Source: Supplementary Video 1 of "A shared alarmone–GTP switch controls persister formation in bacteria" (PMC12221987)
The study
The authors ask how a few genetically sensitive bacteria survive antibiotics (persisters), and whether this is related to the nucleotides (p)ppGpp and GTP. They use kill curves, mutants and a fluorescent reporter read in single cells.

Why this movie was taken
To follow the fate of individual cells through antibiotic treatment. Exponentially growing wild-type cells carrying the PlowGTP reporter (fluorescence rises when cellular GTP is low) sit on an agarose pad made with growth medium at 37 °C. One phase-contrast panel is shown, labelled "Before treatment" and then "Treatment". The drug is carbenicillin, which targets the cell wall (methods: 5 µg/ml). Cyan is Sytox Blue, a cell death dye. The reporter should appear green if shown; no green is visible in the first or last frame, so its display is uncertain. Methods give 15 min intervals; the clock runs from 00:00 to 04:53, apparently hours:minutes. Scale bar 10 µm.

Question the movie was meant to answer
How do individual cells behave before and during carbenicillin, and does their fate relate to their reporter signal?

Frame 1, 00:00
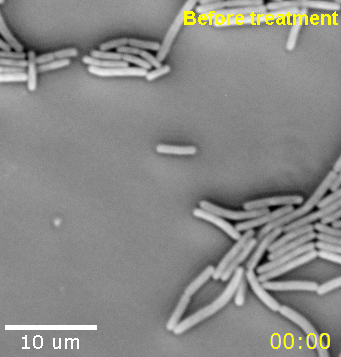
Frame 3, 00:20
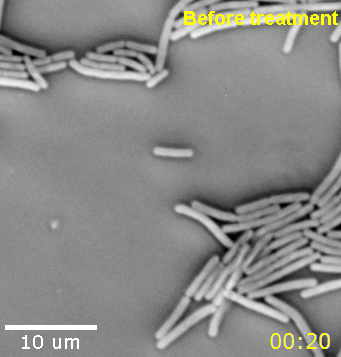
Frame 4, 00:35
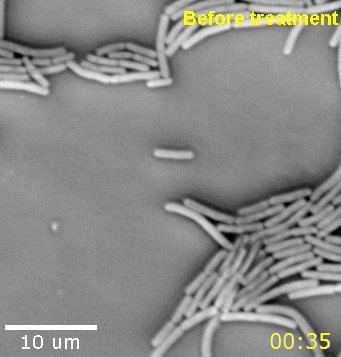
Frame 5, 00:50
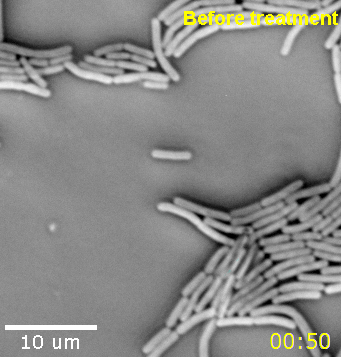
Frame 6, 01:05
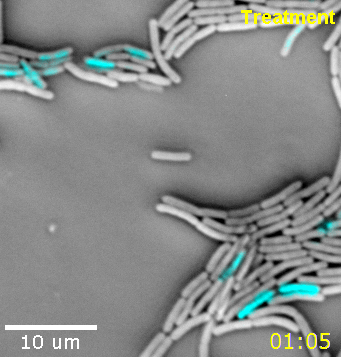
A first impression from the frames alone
Some slow or non-growing cells die first, opposite to growth-dependent killing. Frames: several short rods in the upper middle bundle barely lengthen before treatment, yet they stain at 01:05-01:20 and are ghosts by 01:50. The projecting rod stains at 01:05 and is a ghost by 01:35. More actively growing free-edge neighbours stain later. Established: slow growth usually protects against beta-lactams. Inference: there may be at least two kinds of slow cell, one protected (the lone rod) and one fragile, for example with autolysis still active while wall synthesis is already low. Pre-existing damage is the main alternative.

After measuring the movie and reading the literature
Some non-growing bacteria die first under carbenicillin
In one field of Bacillus subtilis, 9 of 13 tracked rods that had already stopped growing were stained by the death dye or faded in the first carbenicillin frame, ahead of the growing cells touching them; a few had been fading before the drug, so they may have been failing already, and no control shows that the drug was the cause.

What could not be tested comes first: there is no dye-only mock addition, no dye record before drug and no autolysin mutant, and I could not segment the crowded field. So the cause of these deaths, and whether slow cells die early across the whole population, remain open.

Slow growth usually protects bacteria from beta-lactams, and this movie is shown because one non-growing, low-GTP rod survives carbenicillin. The first reader noticed slow rods dying first. For the cells I could track, that is right. Twelve rods in two bundles stayed at 0.86-1.10 of their starting length for 50 minutes while nearby lineages reached 1.69 and 1.78 (automatic check). Counting the lone survivor, 9 of 13 non-growers were stained or ghosts in the first treatment frame and 12 of 13 in the second, against 0 of 4 adjacent growers in both. But 4-5 stained patches among roughly 60 cells in the growing lower bundle are just as early, so early death is not exclusive to slow cells. The projecting rod dies early too, but a label hides its end and its growth is unknown.

Video 4 shows the same order on a small sample: a non-growing chain stains and a non-growing short rod dims in the first drug frame, with 0 of 7 growing lineages stained.

Were these cells already failing? Two short rods in Video 4 fade without drug, and 5 of 11 non-growers here lose at least 30% of local contrast before treatment. Against this, 6 of 11 do not, raw brightness falls clearly only in one, and Video 4's early-staining chain looked normal. Dye and drug are applied to the pad at the designated time, so damaged cells would first colour just then. I favour prior damage at about 0.55. Three rods unstained at 01:05 and stained at 01:20 keep a true drug effect possible, at about 0.25; slow dye arrival could mimic it.

The paper does not report this. Its text says only bright cells were non-growing, and Fig. 3c displays only the lone rod green; twelve non-growing rods in the same field died, so that sentence is too broad here, though the bright rod's survival stands. The nearest result opened is ampicillin killing of most non-growing E. coli; lysis of arrested small B. subtilis cells is known in ytr mutants. What is left as new is the order of staining in one field of wild-type B. subtilis, with weak support from a second: a caution that 'non-growing' can mix dying with dormant cells.

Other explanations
1. Carbenicillin kills intact growth-arrested cells quickly (autolysins active, wall synthesis low), about 0.25. For: C, D, F unstained then stained within treatment; 6/11 with normal contrast before; W in Video 4 normal before; autolysis of arrested small B. subtilis cells in mutants (PMC13729185). Against: fading before drug in some; no drug-free or autolysin control; 15 min sampling.
2. Shock from adding liquid or dye, not drug, about 0.1. For: timing. Against: the lone rod is unaffected. Not testable here.
3. No link to growth (bundle effect or chance), about 0.1. For: bundle mates are related, cells were chosen for traceability, growers also stain at 01:05, no whole-field test. Against: growers and non-growers in the same bundle separate, and Video 4 has the same order.
4. Focus or display artefact: rejected; the lone rod is steady in length, width and contrast, and stained rods become lasting ghosts.

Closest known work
PMC12864937 (opened, passages), nearest: E. coli under ampicillin; 12/16 non-growing and 17/17 slow cells lysed or did not recover. Same: arrest before drug need not protect from a beta-lactam. Left as new: B. subtilis, and staining ahead of touching growers.
PMC13729185 (opened, passages): ytr mutants of B. subtilis form non-growing small cells without active wall synthesis; in incomplete-operon mutants these lyse without drug, by autolysins. Same: species and proposed mechanism. Differs: mutants, no beta-lactam death order; small width is not seen as a marker here.
PMC12074638 (opened, passages): E. coli; non-growers rare, and many that failed to regrow stayed intact. Differs in outcome.
PMC8084331 (opening of abstract only): low-ATP E. coli survive ampicillin, the opposite direction.

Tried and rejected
Whole-field segmentation for a growth-versus-death plot: failed, cells merged. Fisher test in a check: provisional counts, discarded. Narrow width as a marker of a separate class: widths overlap growers in both movies, not supported. Spontaneous lysis in drug-free Video 2: an ambiguous faint tip at frame 9. Lysis of the small reporter-dark rod in drug-free Video 3 (mutant): none seen in about 6 h, which speaks against arrest alone causing lysis. Automatic length check: agrees except P1 and Q, whose ends are obscured. Focus drift, duplicate frames: excluded.

